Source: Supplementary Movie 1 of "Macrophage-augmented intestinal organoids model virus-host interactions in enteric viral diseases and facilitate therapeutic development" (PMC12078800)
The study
The authors culture human primary intestinal organoids (3D epithelial structures grown from biopsies) together with human macrophages, to study enteric virus infection and inflammation in a dish.

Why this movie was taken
It is part of the basic description of the co-culture. Organoids were mechanically broken into fragments, mixed with macrophages differentiated from the human monocytic line THP-1, and seeded on a base of diluted Matrigel. No virus or bacterial stimulus is described for this movie. Macrophages were pre-labelled with the dye CFSE (green); organoid fragments are unstained and seen only in the grey transmitted-light image. Single panel. Imaged on an Opera Phenix with a 10x air objective, as a small z-stack every 30 min, stated to cover the first 18 h after mixing; the file has 33 frames, which at 30 min would be about 16 h, so the exact start and end are unsure. No clock or scale bar is visible in the first and last frames.

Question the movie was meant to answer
How do the macrophages and organoid fragments behave, and how are they arranged relative to each other, over the hours after mixing?

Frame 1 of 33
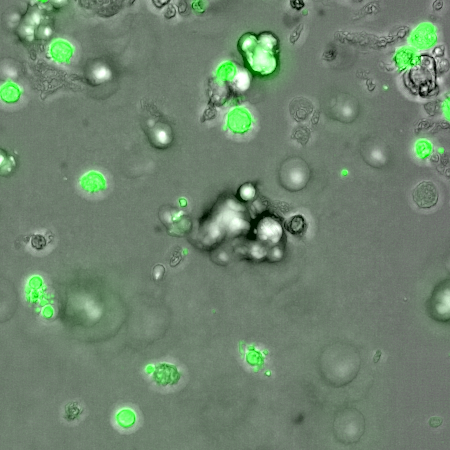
This co-culture brings together two partners of the gut lining that normally sit on either side of a basement membrane: epithelium and macrophages. In the intestine, macrophages beneath the epithelium clear dead cells and microbes and exchange cytokines with it. Here, breaking the organoids has removed that ordered architecture, so macrophages can reach exposed epithelial surfaces directly. The movie asks whether the fragments reseal and regrow, and whether macrophages crawl, gather around them or engulf debris. CFSE couples to proteins inside the macrophages, so it tracks these cells and their remnants, but does not report activation.

At the start the partners are largely separate. The largest epithelial fragment is a compact, irregular clump of rounded, refractile lobes with no clear single lumen, as expected soon after shearing. Unlabelled single cells and ragged debris around it probably come from the same breakage. Most CFSE-bright macrophages are round and scattered, with short surface projections at most, so they have not visibly spread on the Matrigel. Some labelled cells are broken into beads and small vesicles, suggesting blebbing or death during handling. A few labelled cells already touch unlabelled material, including one beside the large fragment, but one frame cannot separate recruitment from chance settling.

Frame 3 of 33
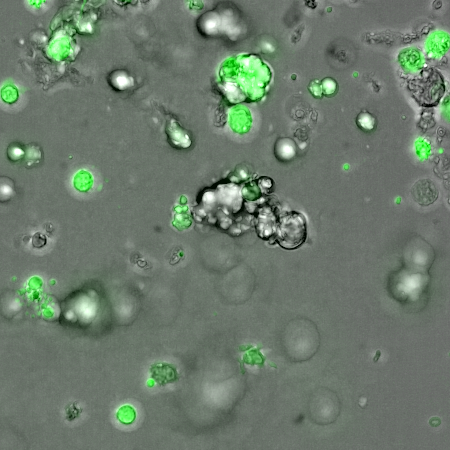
The macrophages' first clear move is to join other cells. Over about an hour, a lobed CFSE-bright clump and a nearby labelled cell with a pale partner close the gap between them, then pack into one compact, smooth-edged aggregate against a large round macrophage. Settling through the soft, dilute Matrigel probably brought them together, with adhesion and cortical tension then rounding the group. Active crawling could contribute, but most isolated macrophages have barely moved. One extends thin lateral processes, so it is probably probing the matrix.

The large epithelial fragment has shifted and rearranged: a rounded lobe with a distinct rim now sits at one end. This could be early resealing, but a lobe turning or sinking into focus would look similar, and no lumen is certain. A weakly labelled cell on its upper side now appears as a macrophage in close contact, without evidence of engulfment. Some spheres I took for unlabelled cells show CFSE as they come into focus, so the first note undercounted macrophages.

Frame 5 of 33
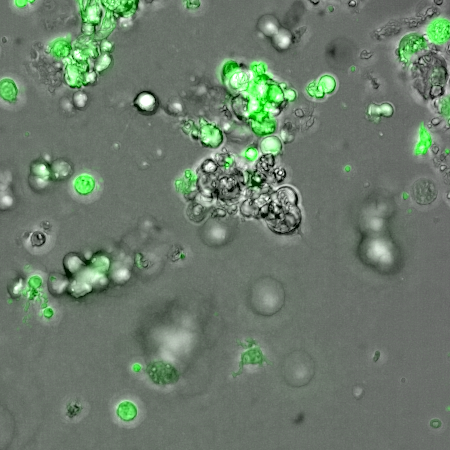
The two partners are now being drawn into one mixed cluster, and a few macrophages are starting to spread. Labelled cells fill the gap between the macrophage aggregate and the large epithelial fragment; one is a sphere that moved inward, then showed its CFSE as it came into focus. An elongated macrophage with a trailing tail shifts toward the same gap. Directed crawling is possible, but settling and shared pulling on the soft gel could do the same, since neighbouring clumps also drift and sharpen.

The aggregate has loosened into distinct lobes, so the rounding I attributed to cortical tension did not last. The epithelial fragment also opens out into separate rounded cells, and its rimmed end becomes several thin-walled domes, which weakens my resealing idea; swollen or blebbing cells are as likely as small lumens. Away from the cluster, one macrophage changes from lumpy to angular and tapered, and another lengthens its processes, probably gripping the matrix, while other isolated cells stay round.

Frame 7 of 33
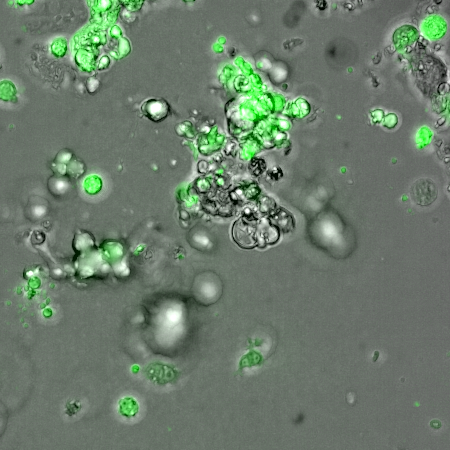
The co-culture is condensing toward the mixed cluster. The macrophage aggregate takes in the large pale labelled cell beneath it, then a labelled pair from its flank, and macrophages now bridge it to the epithelial fragment. Unlabelled spheres and cell clumps lying out of focus approach from several sides, some moving much farther than isolated macrophages nearby. Round bodies with no visible processes are unlikely to be crawling, so passive transport looks stronger: probably settling into a dip or being carried as cluster cells pull on the gel. Much of the small debris elsewhere stays put, so the pull is not uniform.

The fragment's thin-walled domes swing around but stay intact and attached. That persistence fits small lumens somewhat better than transient blebs, though swollen cells remain possible.

Spreading is proving reversible: the tapered macrophage is compact again, and another has lost one side process and shortened the other, so I overstated firm gripping earlier. A macrophage entering the cluster, however, becomes jagged, consistent with active probing there.

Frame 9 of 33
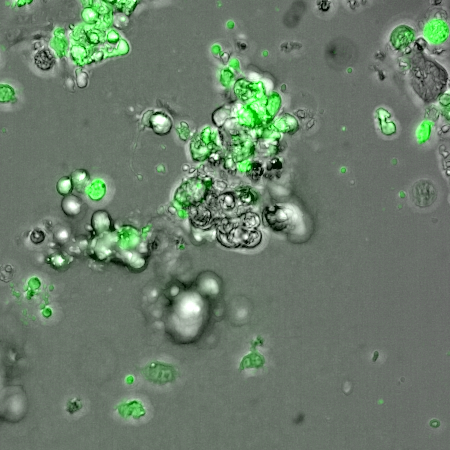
The co-culture keeps contracting inward, now as whole clumps rather than single cells. The left-hand labelled clump and the large out-of-focus clump below both shift toward the epithelial fragment, and a sphere beneath the fragment moves in against it. A second large body meets one of the fragment's lobes, while nearby isolated macrophages hardly change position. Settling or traction through the gel remains likely.

The flanking macrophage now looks broader and granular over the fragment's edge, in close contact but not visibly engulfing it. The thin-walled domes give way to several smaller, crowded lobes, so my argument that their persistence favoured lumens weakens; collapse, folding and rotation are all possible.

The upper-left macrophage colony closes its gap and gains a straight, taut edge. Beside it, unlabelled granular material gathers into a ball as a round macrophage lengthens next to it, possibly debris being collected, or an unlabelled cell rounding up. Farther away, one round macrophage becomes irregular and another tapers, so spreading resumes in some cells.

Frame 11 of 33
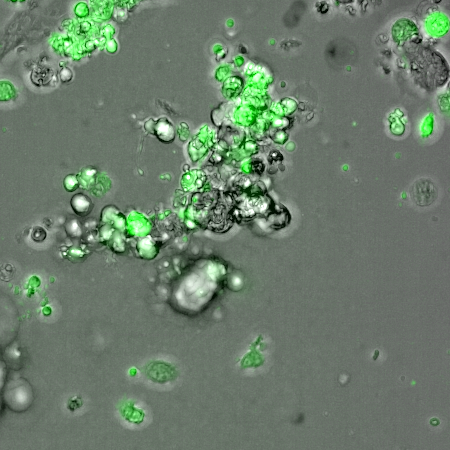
The epithelial fragment is gaining mass by joining with other bodies. Its right-hand neighbour first touches, then becomes a compact lobe packed against it, while the fragment's thin-walled domes give way to dense, folded lobes. Adhesion between epithelial surfaces could produce this compaction, but no resealed lumen is visible. The left-hand clump now nearly reaches the fragment through unlabelled granular material, and as it comes into focus several of its cells show CFSE. The lower clump also moves inward, carrying a labelled cell.

What I called one broadening flanking macrophage now looks like at least two labelled cells: a round, vesicle-filled one and a patch along the fragment. The vesicles could be phagosomes or signs of degeneration.

In the small left-hand group, one CFSE-bright macrophage turns dim and granular within about 30 minutes, suggesting lysis and leakage of labelled protein, though flattening or defocus could contribute.

The upper-left colony absorbs its elongated neighbour and loses its taut edge, leaving the granular ball behind, which weakens the idea that macrophages were collecting it.

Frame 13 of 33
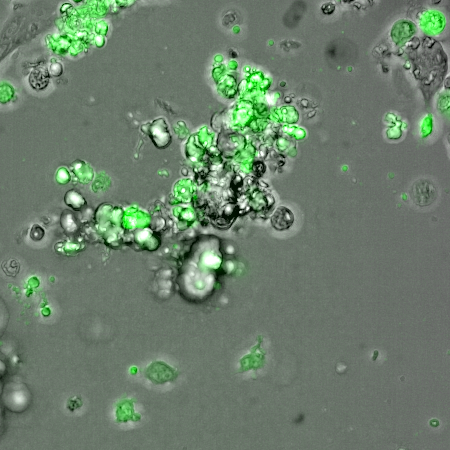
The epithelial fragment is sorting its members rather than simply growing. Its core stays crowded, but the outermost lobe separates as one smooth, round, granular cell, which could be shed or merely poorly attached. That corrects my claim of stable packing there. A weakly labelled cell now shows on the fragment's right-hand lobe, so macrophage contact may be wider, though focus could have revealed it.

The lower clump, with its macrophage, turns and closes most of the remaining gap, while the left-hand clump stops advancing and flanking macrophages shift toward it. An unlabelled cell also appears to leave the cluster's upper tip, so the inward pull is not universal.

At the upper right, a large unlabelled granular body draws out a tapering process toward a spindle-shaped macrophage; it is probably an adherent, spreading cell or epithelial patch. One isolated macrophage below becomes more many-pointed, consistent with probing. The dimmed left-hand macrophage stays dim and granular, favouring lasting damage over brief defocus.

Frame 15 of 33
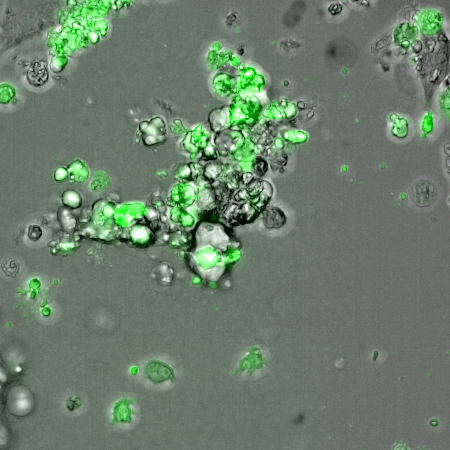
The inward pull now brings the lower clump into contact with the epithelial fragment, closing the gap within the first half hour. As it comes into focus, the clump proves to be two large pale lobes with a CFSE-bright macrophage at their junction, another on the flank and small labelled bodies at the base. The macrophage probably travelled with the clump, since it was already there before docking; wedging between lobes fits adhesion, and engulfment is not shown.

The fragment's core and right-hand lobe round up into one smooth-edged, folded ball. Cell–cell adhesion and cortical tension could produce this, so compaction has resumed, though rotation may contribute and no lumen is clear. The granular outer cell now lies against the ball, which weakens my suggestion that it was being shed.

Below, the many-pointed macrophage withdraws its long process and keeps short spikes without travelling, consistent with local probing. A pale sphere beneath the upper-left colony now carries CFSE and touches it, through either macrophage contact or a focus change.

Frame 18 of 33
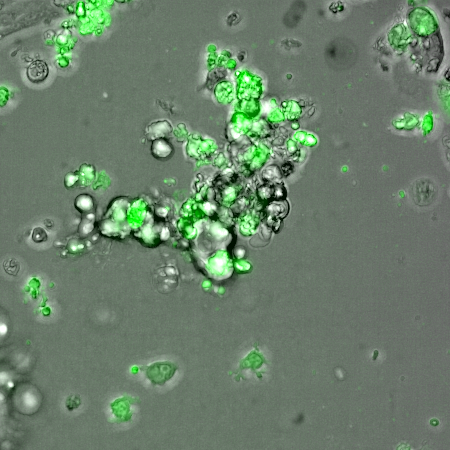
The epithelial fragment reverses its compaction while the clumps docking on it tighten. Its folded ball flattens and darkens within the first half hour, then opens into separate round lobes, so the compaction I described was not stable resealing. The granular outer cell loses its separate outline at the edge of the right-hand lobe after an hour, and half an hour later a clear, thin-walled bulge hangs there, probably a bleb on a swelling cell. At least two CFSE-labelled cells now show among the lobes; macrophages may be working into loosened contacts, but rotation could equally expose cells already there.

The lower clump's two pale lobes merge into one smooth, pear-shaped body, with its labelled macrophage now toward the far end. Flanking macrophages shift down against its upper side, without clear engulfment. The left-hand clump resumes its inward move, drawing into a rounded, smooth-edged mass that probably reflects adhesion and cortical tension. Above it, a pale lobed sphere resolves into two unequal bodies within the first half hour, through a doublet turning, blebbing or division.

At the upper right, the granular body withdraws its tapering process, consistent with a living, contractile cell or patch, while a nearby macrophage elongates until it almost meets the spindle-shaped one. The granular ball near the upper-left colony gains a smooth rim, favouring a rounded cell over collected debris.

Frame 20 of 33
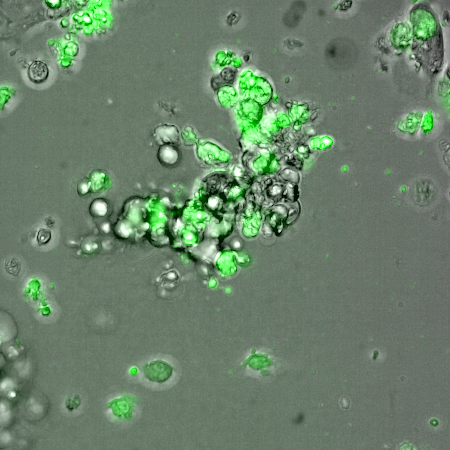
The mixed cluster now travels as a unit while its members tighten. The left-hand clump closes on the epithelial fragment, forming a near-continuous body, but the fragment's far edge also advances away from the clump. Loosely trailing spheres and a labelled pair follow, while the isolated macrophages below stay in place. I therefore overstated convergence onto a fixed fragment: the cluster probably slides or sinks through soft gel, perhaps aided by traction from its own cells.

The lower pear-shaped body does not hold: within the first half hour its pale part narrows to a wedge against the cluster, leaving a labelled macrophage projecting from its end. Stretching, collapse or rotation could explain this, so lasting fusion is unsupported.

One flanking macrophage smooths into a teardrop, its narrow neck reaching a small labelled body, consistent with cortical remodelling and adhesion. Above, lumpy labelled bodies resolve into rounder cells. Below, one isolated macrophage loses its tapered end while the many-pointed one becomes spindle-shaped in place, so shape change continues without migration.

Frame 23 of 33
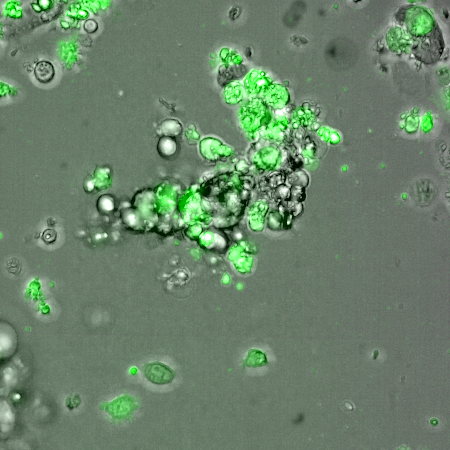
The mixed cluster keeps sliding, now more slowly, while its epithelium compacts again. The fragment's dark core and the pale lobe beneath it merge into one large, round, dark-rimmed body over about an hour, and a thin-walled dome on the right-hand lobe disappears, leaving packed round cells with a tighter outline. Cell–cell adhesion and cortical tension would fit, but earlier compaction reversed and no lumen is clear. The dome's loss argues against a stable lumen there; a bleb retracting or a cyst collapsing is likelier.

The pale wedge below rounds into an egg shape beside small labelled cells, so stretching was temporary. The flanking teardrop macrophage loses its neck and separates by a narrow gap from its small labelled neighbour, so that contact did not last. In the column, one round macrophage loses its crisp rim after an hour and becomes a coarse, grainy patch that keeps its CFSE, consistent with early degeneration, though pressing against neighbours could blur it.

At the upper left, a vesicle-filled macrophage becomes a diffuse, ragged patch as an unlabelled sphere appears nearby. If this is the earlier pale sphere, its CFSE came from contact; the macrophage may be flattening or lysing. Among isolated macrophages, one retracts its processes while another spreads in place.

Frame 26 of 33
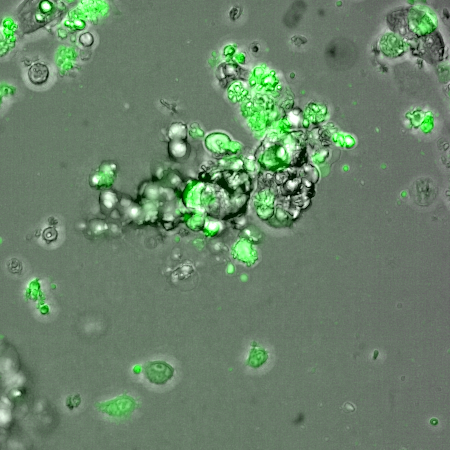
Macrophages within the mixed cluster are now probably dying while others stay packed against epithelium. One round macrophage in the upper column keeps its CFSE for the first half hour, then abruptly leaves a faint granular ghost. Its outline remains roughly in place, so membrane rupture with loss of labelled protein is likelier than departure, though a focus change could contribute. Its neighbours turn vesicle-filled and their borders blur, through degeneration or phagocytic vacuoles. An unlabelled sphere brightens nearby.

The fragment's large dark-rimmed body divides again into a folded upper part and a pale round lobe capped by CFSE, so the merger I described did not last. Above it, labelled and unlabelled cells share a smooth outline, consistent with adhesion; overlap could mimic engulfment. A weak CFSE signal appears on the right-hand lobe's lower edge.

The cluster still slides slowly, while isolated macrophages below reshape without travelling: one extends and retracts a process, another tapers. At the far right, two labelled cells join.

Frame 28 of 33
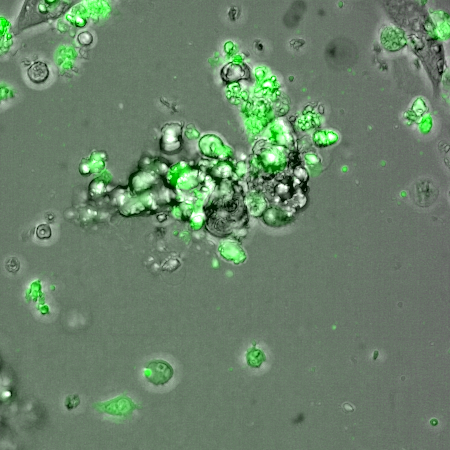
A macrophage away from the epithelium meets debris without clearly engulfing it. A small CFSE-bright body moves from beside the isolated oval macrophage to overlap its edge within the first half hour, and remains at the margin as the cell rounds up. It keeps its size and brightness and partly projects beyond the outline, so attachment or resting on the surface is safer than phagocytosis, which remains possible.

At the upper right, the unlabelled granular body spreads, showing a faint sheet and then a long tapered extension past its macrophage neighbours. This firm adhesion supports a living cell or epithelial patch; another unlabelled cell at the upper left also sharpens to a point.

The mixed cluster has almost stopped advancing, but its epithelium still rearranges. The fragment's folded part rounds into a dark-rimmed granular body that shifts downward without a clear lumen. The pale lobe, with CFSE still against it, shifts the other way and by the end shows a bright ring around a slightly darker centre, perhaps the first view of a cavity. The two therefore probably keep parting. The rest of the labelled cap breaks into separate cells and a strand along the flank, while the spiky macrophage below smooths into an oval.

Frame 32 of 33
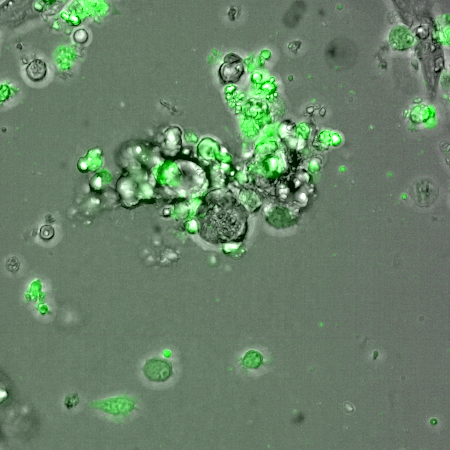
The epithelium now shows its best candidate for a re-formed cyst. In the left-central part of the cluster, the pale ring becomes a clear, thick-walled oval with a much darker centre within the first half hour and stays open for about two hours, with a CFSE-bright macrophage against one side throughout. Epithelial cells may have resealed around a lumen, by junction assembly and fluid secretion, though the ring clears as the neighbouring body shifts away, so rotation into focus could have exposed an existing cavity. Below it, the dark-rimmed body rounds into a large granular sphere without a clear lumen; the oval macrophage beneath ends up flattened against its base.

The isolated oval macrophage does not keep the small CFSE body: it sits at the cell's edge, then lies outside on another side after about an hour and stays there, so it was probably only resting on the surface.

Macrophage degeneration continues. In the column, a vesicle-filled macrophage shrinks and breaks into a chain of CFSE-bright beads, consistent with apoptotic fragmentation, while neighbours keep large vacuoles and their label. At the far right, the spindle-shaped member of the joined pair pushes out a smooth, round, CFSE-filled bulge that enlarges over the last hour. Membrane ballooning in a failing cell is likely, without dye loss yet; a reversible bleb is possible. The macrophages below reshape in place.

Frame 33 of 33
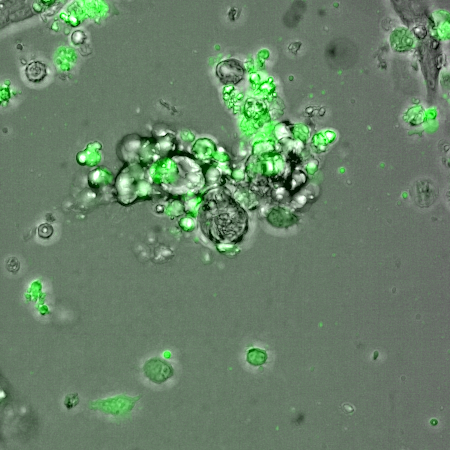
The epithelial cyst candidate persists but does not expand as the movie ends. Its thick wall stays intact and shows faint radial creases, as side-by-side columnar cells might, while the darker centre narrows to a curved slit. A resealed epithelium with a small lumen remains plausible; partial collapse or tilt could explain the narrowing. The CFSE-bright macrophage still caps one end, now rounder, without clear entry into the cavity.

Below it, the large granular body lengthens into a smooth egg shape, keeping its flattened macrophage at the base, so its outline is still being remodelled. Column macrophages retain CFSE, but one shows larger, clearer vacuoles, through phagocytosis or degeneration, beside the beaded remains of its neighbour.

In the far-right pair, the ballooning macrophage's smooth bulge swells further, until it is larger than the compact bright remnant of the cell it came from. The bulge still holds CFSE evenly, so its membrane probably remains closed, as in a swelling, dying cell before rupture. One isolated macrophage withdraws its fine processes and rounds up, while its spindle-shaped neighbour stays spread. Overall, macrophages remain closely packed with epithelium, but engulfment is unproven.

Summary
Separately prepared epithelium and macrophages condense into one mixed cluster, but the epithelium does not visibly rebuild a stable organoid. Times assume 30 min per frame. At 0 h the broken epithelial fragment is a compact clump, and CFSE-labelled macrophages are mostly round and scattered. By about 4 h macrophages pack into a column against it. Clumps from the left and below, some carrying macrophages, then move in; the lower one docks by about 6.5–7 h and the left one nearly merges by 9.5 h. From about 8.5 to 12 h the joined cluster slides by roughly one macrophage diameter, then almost stops. Settling into soft gel and traction by cluster cells are the likely causes; cell adhesion then probably holds the mass together.

The epithelium compacts and loosens repeatedly from 7 to 14 h. A thick-walled cyst candidate begins to show on the left at about 13.5 h and is clear by 14 h, but its cavity narrows by 16 h. Some macrophages degenerate: one in a small left-hand group abruptly loses about half its CFSE at 5 h and one in the column becomes a faint ghost by about 12 h, both probably by rupture; other column cells become vacuolated or break into beads, and one at the far right balloons from 15 h. Isolated macrophages below change shape, one ending stably spread, but barely travel.

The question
The movie answers this partly. It clearly shows arrangement: macrophages start mostly apart (frame 1), form a column touching epithelium (frame 9), sit between and around docked fragments (frame 15), and remain closely packed with them to the end (frames 26 and 33). Not all join; several stay isolated, and a separate macrophage colony persists at the upper left.

Behaviour is less clear. Macrophages spread, retract and adhere, but directed migration toward epithelium is not shown, because round bodies without visible processes move inward too. Engulfment and entry into epithelium are also unproven here: contact, overlap and focus changes look alike, and the one phagocytosis candidate was outside again within an hour and a half. A z-stack from the same study, stained for EpCAM, does show CFSE cells both around and inside a large, cavity-containing epithelium, but not how they got there. This is a single field.

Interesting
First, a pale sphere without clear processes travelled about four macrophage diameters in 4.5 h, while isolated macrophages stayed within about half a diameter and debris beside the column stayed put. Cells in the cluster may pull on the gel, or clumps may slide into a dip; arriving clumps also come into focus, which fits settling. I am confident of the movement, not its cause. Gel-embedded beads, myosin inhibition and epithelium-only or macrophage-only cultures would separate these.

Second, macrophages in the column became vacuolated or fragmented, while three isolated ones below stayed intact. Crowding or contact with dying cells may drive phagocytic loading or degeneration. The contrast is weak, because macrophages outside the cluster also lost CFSE or ballooned. Unstained epithelium labelled with a pH-sensitive dye, plus a membrane-permeability death dye, would test it.

Third, an unlabelled granular body at the upper right extended a long process, withdrew it and extended it again (frames 15, 26 and 33). It is very probably alive and adherent, but could be spreading epithelium, a stromal cell from the biopsy or a macrophage that lost CFSE. Staining for EpCAM, vimentin and CD45 would identify it.

